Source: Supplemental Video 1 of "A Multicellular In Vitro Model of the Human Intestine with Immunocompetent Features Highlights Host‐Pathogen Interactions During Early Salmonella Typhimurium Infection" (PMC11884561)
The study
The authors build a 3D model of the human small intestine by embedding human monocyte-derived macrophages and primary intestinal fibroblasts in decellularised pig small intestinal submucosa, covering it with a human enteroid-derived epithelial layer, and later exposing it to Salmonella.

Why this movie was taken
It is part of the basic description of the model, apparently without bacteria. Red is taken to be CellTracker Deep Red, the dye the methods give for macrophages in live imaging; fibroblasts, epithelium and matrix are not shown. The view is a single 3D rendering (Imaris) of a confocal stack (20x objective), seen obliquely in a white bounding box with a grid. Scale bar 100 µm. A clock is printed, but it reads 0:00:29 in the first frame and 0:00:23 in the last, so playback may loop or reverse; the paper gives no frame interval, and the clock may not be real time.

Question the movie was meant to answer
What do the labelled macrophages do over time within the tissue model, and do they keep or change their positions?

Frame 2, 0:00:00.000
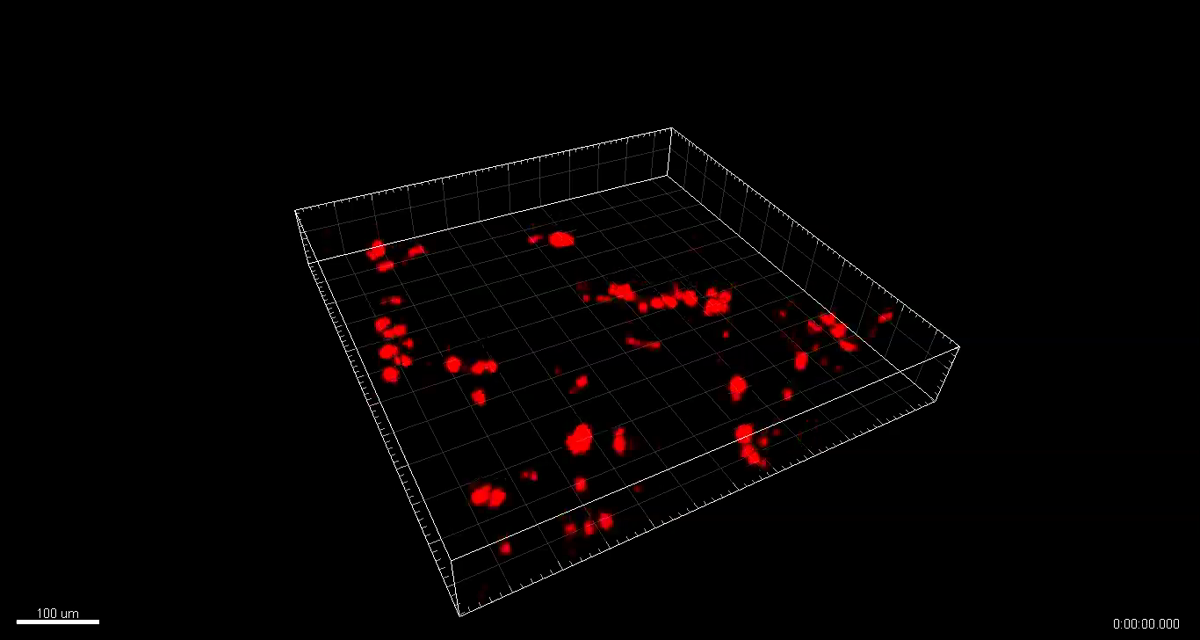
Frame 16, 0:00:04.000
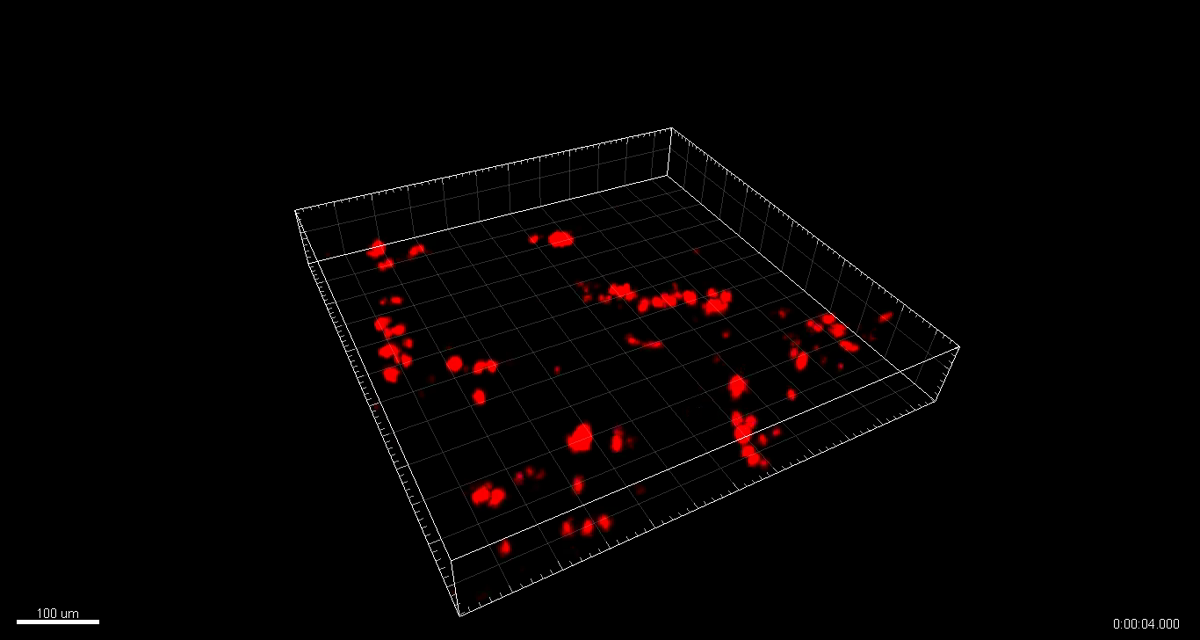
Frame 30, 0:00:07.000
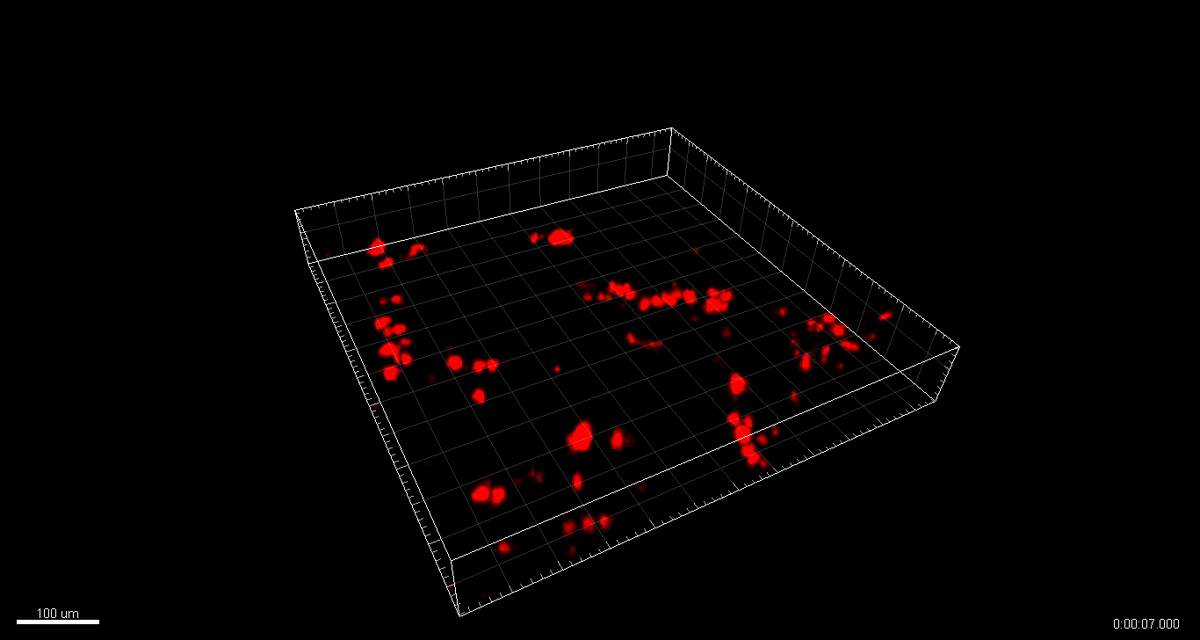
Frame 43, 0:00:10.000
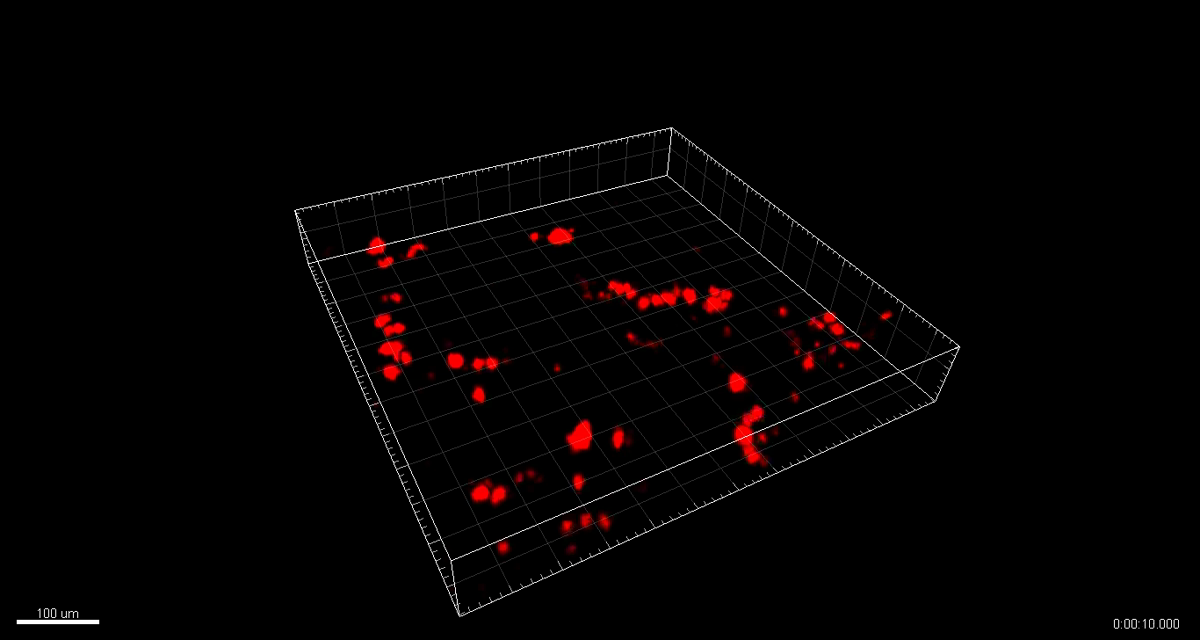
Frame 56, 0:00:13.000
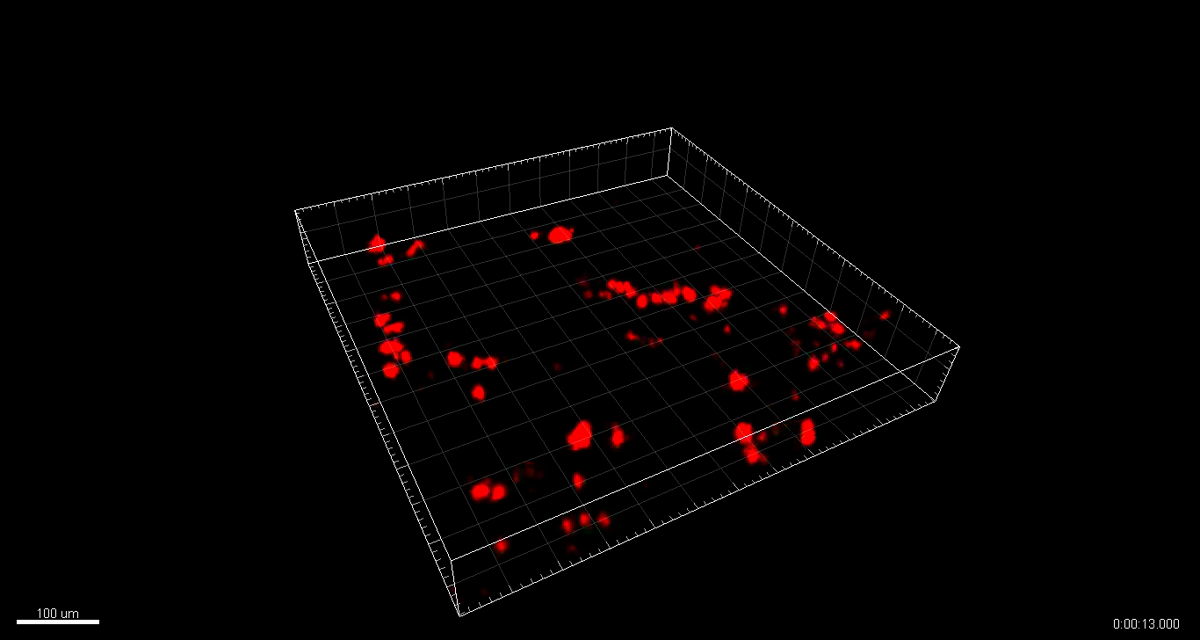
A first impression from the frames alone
One probable cell pair makes two fast moves separated by a temporary stop, in a mostly fixed population. Frames: a two-lobed body crosses between about frames 6 and 16, abuts the front group until about frame 43, is detached at 48 and lodges nearer the side corner by 56. Nearby large macrophages barely move. During both moves (frames 9 and 48) its outline is broken into steps, while neighbours are not. Inference: it moved while optical sections were being collected, which is easier to explain by transport in fluid with catch and release than by crawling. The background describes no weakly held mobile fraction. Fast amoeboid crawling remains possible because the clock scale is unknown.

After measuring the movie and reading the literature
One labelled pair moves, stops, moves again
In a lab-grown gut tissue where most labelled macrophages stay put, one two-lobed labelled body crosses about 165 µm in three recordings, rests against other cells, then moves about 75 µm more and stops, but with no time scale one cannot tell whether it crawled or was carried by fluid.

What cannot be decided comes first. The time between stacks is unknown, and the movie has no tracer, viability dye or inhibitor. Whether the moving body crawled or was carried is therefore untested.

The movement itself is real. One two-lobed body, 1 in 1 movie, travels 46, 76 and 44 µm in three successive stacks. It then rests beside the front cell group at 1-3 µm per step, leaves with steps of 7, 13, 21 and 35 µm, and lodges (scale from checks assuming a 50 µm grid). Twenty-one of 44 starting bodies could be followed through all 24 stacks and all 21 stay, apart from a shared slow drift; the other 23 were lost by dimming, merging or splitting. All 24 displayed intervals show no other large body jumping. The first two positions are less secure, because the body is then only about half its later area.

The stepped outline is weaker than described. It is clear at clock 2, but at clock 11 it is within the ordinary range, as it is at clock 3 and 12, and some static clusters are as textured. Movement during sectioning is plausible at clock 2 and not shown for both moves. A calculation from the dot spacing gave stacks lasting longer than the interval between them, which is impossible under steady motion. I withdraw that route to a speed.

A second, smaller body moves during clocks 2-4 and stops at the same stack as the pair. In the first interval their headings are 13 degrees apart, which suggests something carrying both. In the next they differ by 42 degrees; later the small body moves alone, and nothing accompanies the pair's second move. A uniform current is not supported; local transport with catching is still possible.

Published speeds of about 1 µm/min for macrophages and 4 µm/min for monocytes would require about 76 or 19 minutes for the largest step. An overnight-type interval would allow crawling; a short one would not.

The paper cites the video as macrophage migration, without tracks in the passages read. Figures 1 and 4, the graphical abstract and the supplementary legends do not analyse it.

I hold passive displacement at 0.45 and crawling at 0.40. What remains new is one measured stop-and-go track and a caution: the most visible motion here does not by itself establish macrophage migration. Time-stamped raw stacks and inert beads would settle it.

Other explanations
1) Active amoeboid crawling, about 0.40. For: authors call it migration; gradual start, pauses and changing direction fit; no co-moving neighbours. Against: 76 µm in one interval needs about 19 min at 4 µm/min (monocytes) or 76 min at 1 µm/min (macrophages); the interval is unknown, so this is not decisive.
2) Passive displacement, about 0.45: see best explanation.
3) Different bodies seen in turn (focus, blinking), about 0.05 for t2-t13; about 0.25 for the t0/t1 link alone. Against: one two-lobed body per stack. For, at t0/t1: half the area.
4) Stage, focus or rendering shift, under 0.02: whole-field shift is at most 0.75 px per step over t0-t23; the -3.15 px shift to t29 spans six indices.
5) Pulled by unlabelled fibroblast or matrix, about 0.08: no labelled neighbour follows, but fibroblasts are invisible here.
For the stepped outline separately: coarse z-sampling and rendering of textured, multi-cell blobs is a real rival, since static clusters score as high.

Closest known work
Nearest: PMC11884561 (opened), same movie, read as macrophage migration; left as new: only the measured track of 1 pair and 1 small body, and the caution that the cause is undetermined. PMC4848558 (opened in passages): monocytes about 4 µm/min, macrophages about 1 µm/min; low-adhesion monocytes 'moved like fluttering leaves'; same lineage and weak adhesion, but active chemotaxis with known timing. PMC10427406 (opened in passages): macrophages cross non-adhesive gaps between adhesive islands at 0.7-0.9 µm/min; same hold-and-move pattern, but slow crawling on 2D patterns. PMC8115330 (opened in passages): zebrafish macrophages 2.4 µm/min, 7.8 with MMP inhibition. PMC8124513 (not opened): detachment and reattachment of cancer-line cells. Searches found no direct match.

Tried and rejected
Global drift as cause: rejected. Width/height as smear measure: does not discriminate. Texture as proof of motion during sectioning: clear at t2 only and matched by static clusters. Section-timing estimate, which I first used to argue for speeds above crawling: withdrawn, gives stack durations of 1.98 and 1.43 intervals. Common current: not supported by co-motion of other bodies, by the 42 degree divergence at t3-t4, or by the small body's later solo move. Clock read as seconds: not adopted. Literature searches for passive drift or scan skew: no match.

